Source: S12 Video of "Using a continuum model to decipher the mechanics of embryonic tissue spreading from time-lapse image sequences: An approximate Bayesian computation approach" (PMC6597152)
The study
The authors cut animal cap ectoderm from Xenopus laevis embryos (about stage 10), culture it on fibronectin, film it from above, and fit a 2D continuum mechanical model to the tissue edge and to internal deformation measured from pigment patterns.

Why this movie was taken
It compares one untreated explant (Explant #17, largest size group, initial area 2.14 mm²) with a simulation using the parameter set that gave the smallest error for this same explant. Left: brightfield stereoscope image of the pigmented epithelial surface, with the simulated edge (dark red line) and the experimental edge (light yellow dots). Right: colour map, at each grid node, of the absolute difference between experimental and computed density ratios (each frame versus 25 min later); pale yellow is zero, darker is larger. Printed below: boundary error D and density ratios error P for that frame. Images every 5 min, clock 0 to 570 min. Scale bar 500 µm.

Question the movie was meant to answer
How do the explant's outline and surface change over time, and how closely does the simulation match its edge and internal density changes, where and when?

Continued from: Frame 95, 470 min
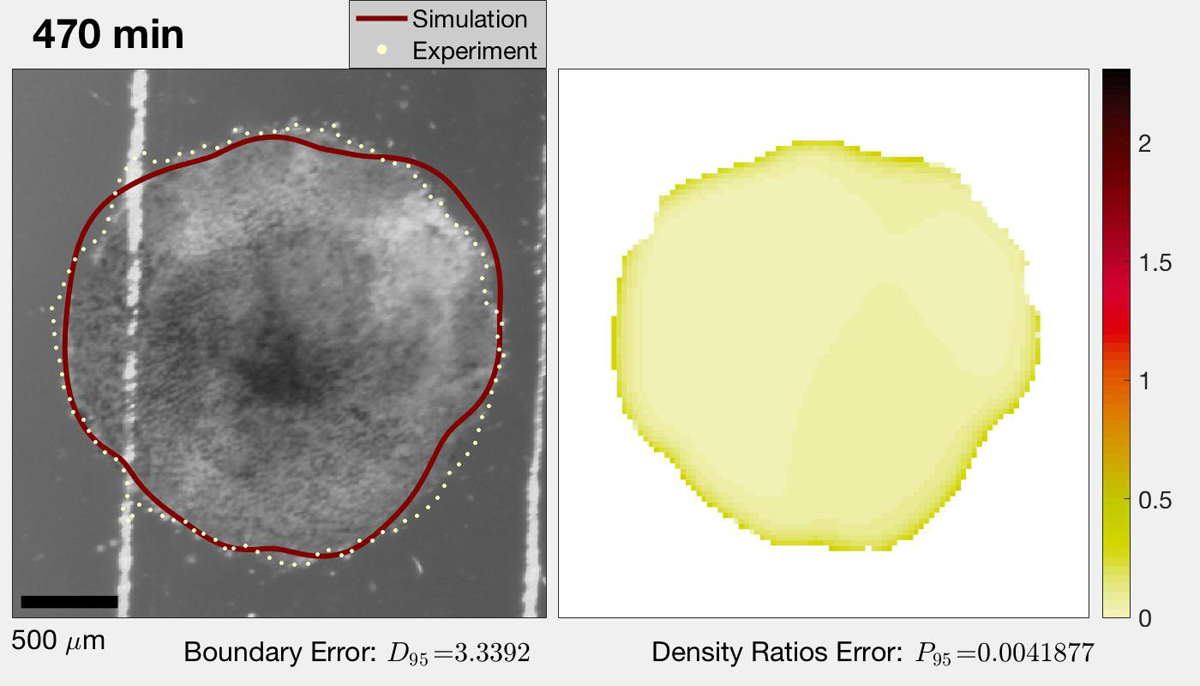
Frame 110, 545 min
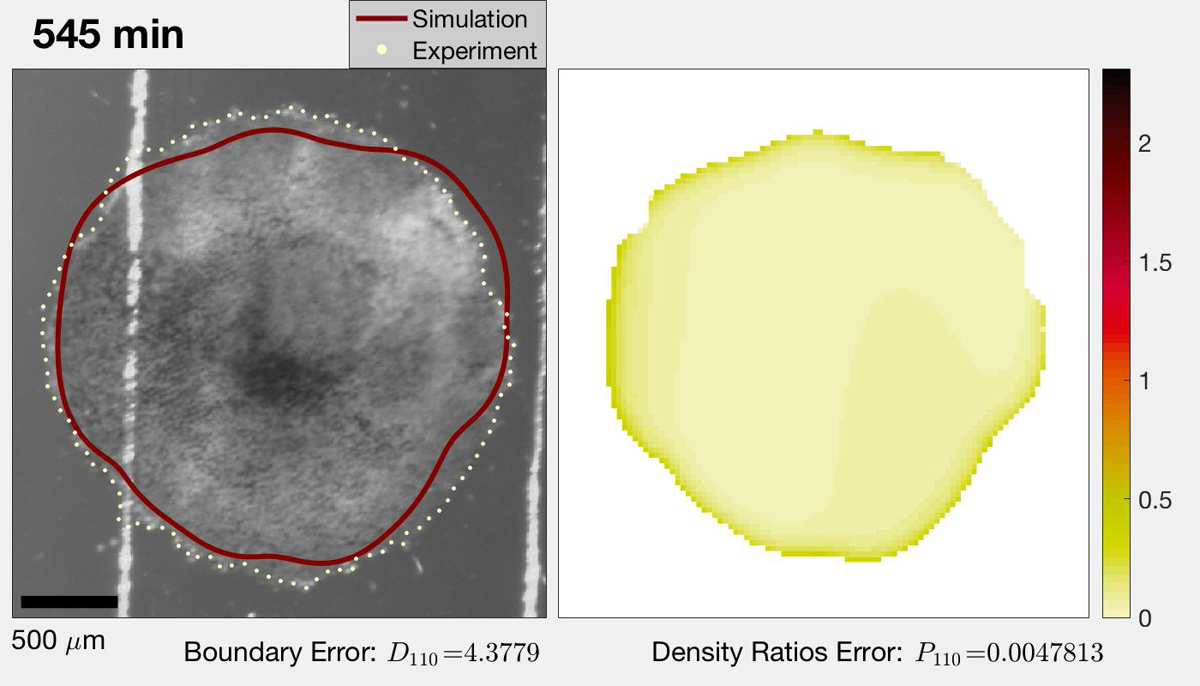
The ectoderm keeps spreading, fastest along margins that were slower before. The bottom and the upper margin each advance roughly 100 µm in 75 min, near 80 µm/h, and the dark flank about 55-70 µm. A ragged, translucent rim at the top suggests marginal cells have thinned and are crawling ahead. Advance at these rates argues against elastic tension halting the tissue; the sheet is probably yielding by rearrangement or thinning. The dark core stays put while a narrow dark streak sharpens beside the paler round patch, perhaps a shallow fold or denser pigment.

The upper pale flank slips once more. It advances until about 505 min, then its sheet edge snaps back about 50 µm by 510 min, and the outline follows, leaving a step beside cells that stay attached. Adhesion there is probably still failing intermittently under tension, even as the rest of the rim holds and advances.

The model gains only about 30-40 µm, so it lags most of the rim yet overshoots this flank. D climbs to 4.38, fastest between 480 and 520 min. P peaks near 0.0049 at 525 min; mismatch remains strongest at the rim.

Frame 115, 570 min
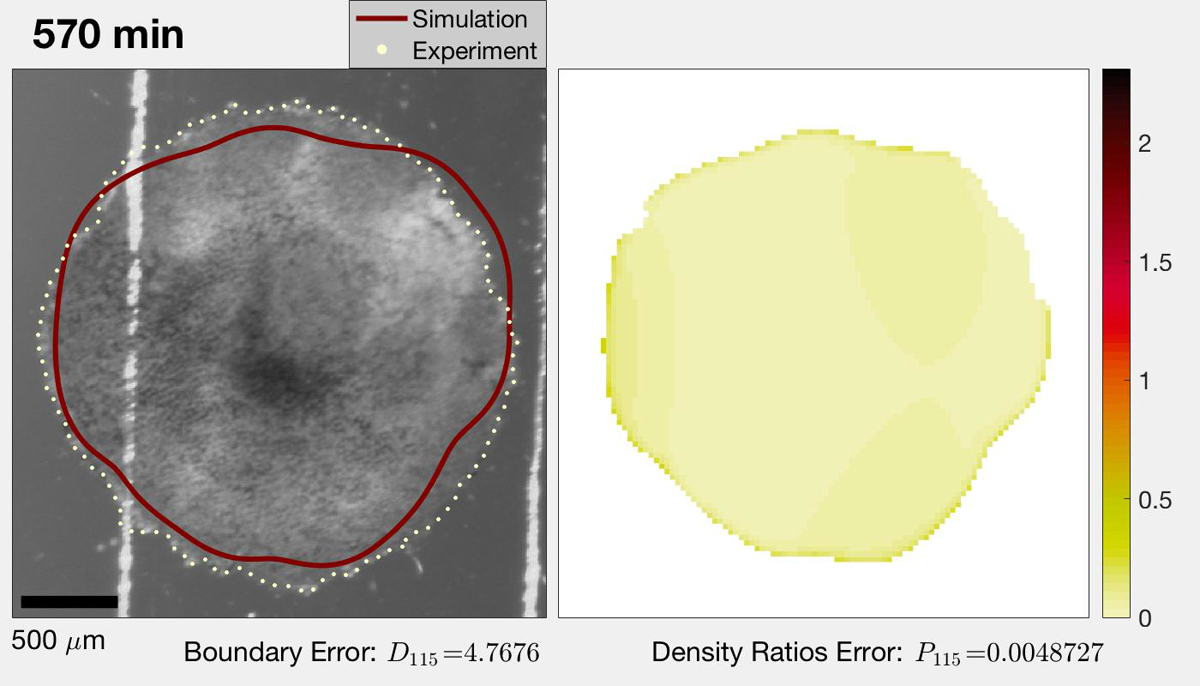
The ectoderm is still expanding when the movie ends. The bottom gains about 35 µm in 25 min, near 80 µm/h, the top about 20 µm and the dark flank's outline about 15 µm. Its sheet is now about 2.5 mm across, more than twice its starting area. With the dark core and pigment mottling coherent, this fits a cohesive tissue that thins while marginal deep cells probably pull it outward. Added cell volume is unlikely, since early embryonic cells mostly divide without growing.

The upper pale flank barely moves, and its outline keeps the step left by the last slip, as expected if its grip remains weak.

The model edge gains only 10-15 µm, trailing most of the rim but overshooting this flank. D climbs to 4.71 by 555 min, then levels near 4.77. P peaks near 0.0049 at 565 min, so its 525 min value was part of a late high phase interrupted by a dip to 0.0046. Rim density mismatch fades by 570 min while broad faint zones shift inside. The model misjudges outline more than local thinning, although the map covers little beyond the area inside both edges.

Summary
Animal cap ectoderm spreads as a cohesive two-tissue sheet. In other work, its cells engage fibronectin through integrins and its deep cells intercalate as the tissue thins (PMC2871791, PMC4865533), while cadherin adhesion and actomyosin hold the sheet together. Here the explant grew from about 1.7 mm across to about 2.5 mm, roughly 2.14 to 4.7 mm². Early embryonic cells divide largely without growing, so this probably reflects thinning and rearrangement, not added tissue.

Up to about 190 min the pale flank led, while the dark flank hardly left the bright streak beside it for 150 min; the cut notches smoothed. The dark flank then accelerated to 60-70 µm/h, gaining about 200 µm between 270 and 470 min, and later the bottom and top reached 80-90 µm/h. The pale flank advanced in a stick-slip way. Its sheet edge snapped back tens of micrometres within minutes, most strongly at 270-280, 375-380 and 505-510 min, stranding bright clusters at the first two, then crept out again. The pigment pattern stretched without obvious mixing, as expected if neighbouring cells largely stay together.

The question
The movie answers partly. The outline expands and rounds, with leadership passing from the pale flank to the opposite side, bottom and top. The model expands more evenly and keeps its starting lobes, overshooting the dark flank at 225-270 min, then trailing most of the rim while overshooting the upper pale flank at 470-570 min. Nothing in its smooth advance reproduces the recoils. D falls to 0.79 at 5 min and reaches 4.77 at the end, although 2.62 with coincident edges shows it is not simple separation. Some mismatch is in the tracing: at 310 min the outline leaps outward at the dark flank while visible cells move smoothly. Density changes agree better (P 0.0028-0.0049), mismatch being mainly peripheral. A companion map of measured strain varies smoothly and lacks the broad rim band, so the model's edge probably supplies it. Each comparison spans only 25 min, and the map covers roughly the area inside both edges, so this agreement is a weaker test.

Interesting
1. Margins start at different times. The dark flank's late start could mean delayed deep-cell adhesion or traction, thicker tissue that yields late, or obstruction by the streak, probably a substrate scratch. I am confident of the delay and of smooth advance after it, but not of the cause. Explants placed away from scratches, with traction force microscopy and membrane-labelled deep cells, would separate these.

2. The pale flank repeatedly tears loose and recoils. Weak adhesion, high tension in sheet that has already stretched, or patchy fibronectin could explain it; the illumination dims at 265-270 min, so a disturbance could have contributed to the first large slip but not obviously to the later ones. I am confident of the recoils, less so of the cause. High-magnification imaging of integrin adhesions, laser cuts to compare recoil around the rim, and myosin inhibition would distinguish them.

3. The broad dark region shrinks to a compact core beside a dark streak as the surrounding tissue pales. Pigment dilution by thinning fits the paling; the core could be thicker tissue, a fold or apically constricted cells. I am confident of the pattern but not its cause. Confocal sections, tracking of apical areas and myosin inhibition would test it.

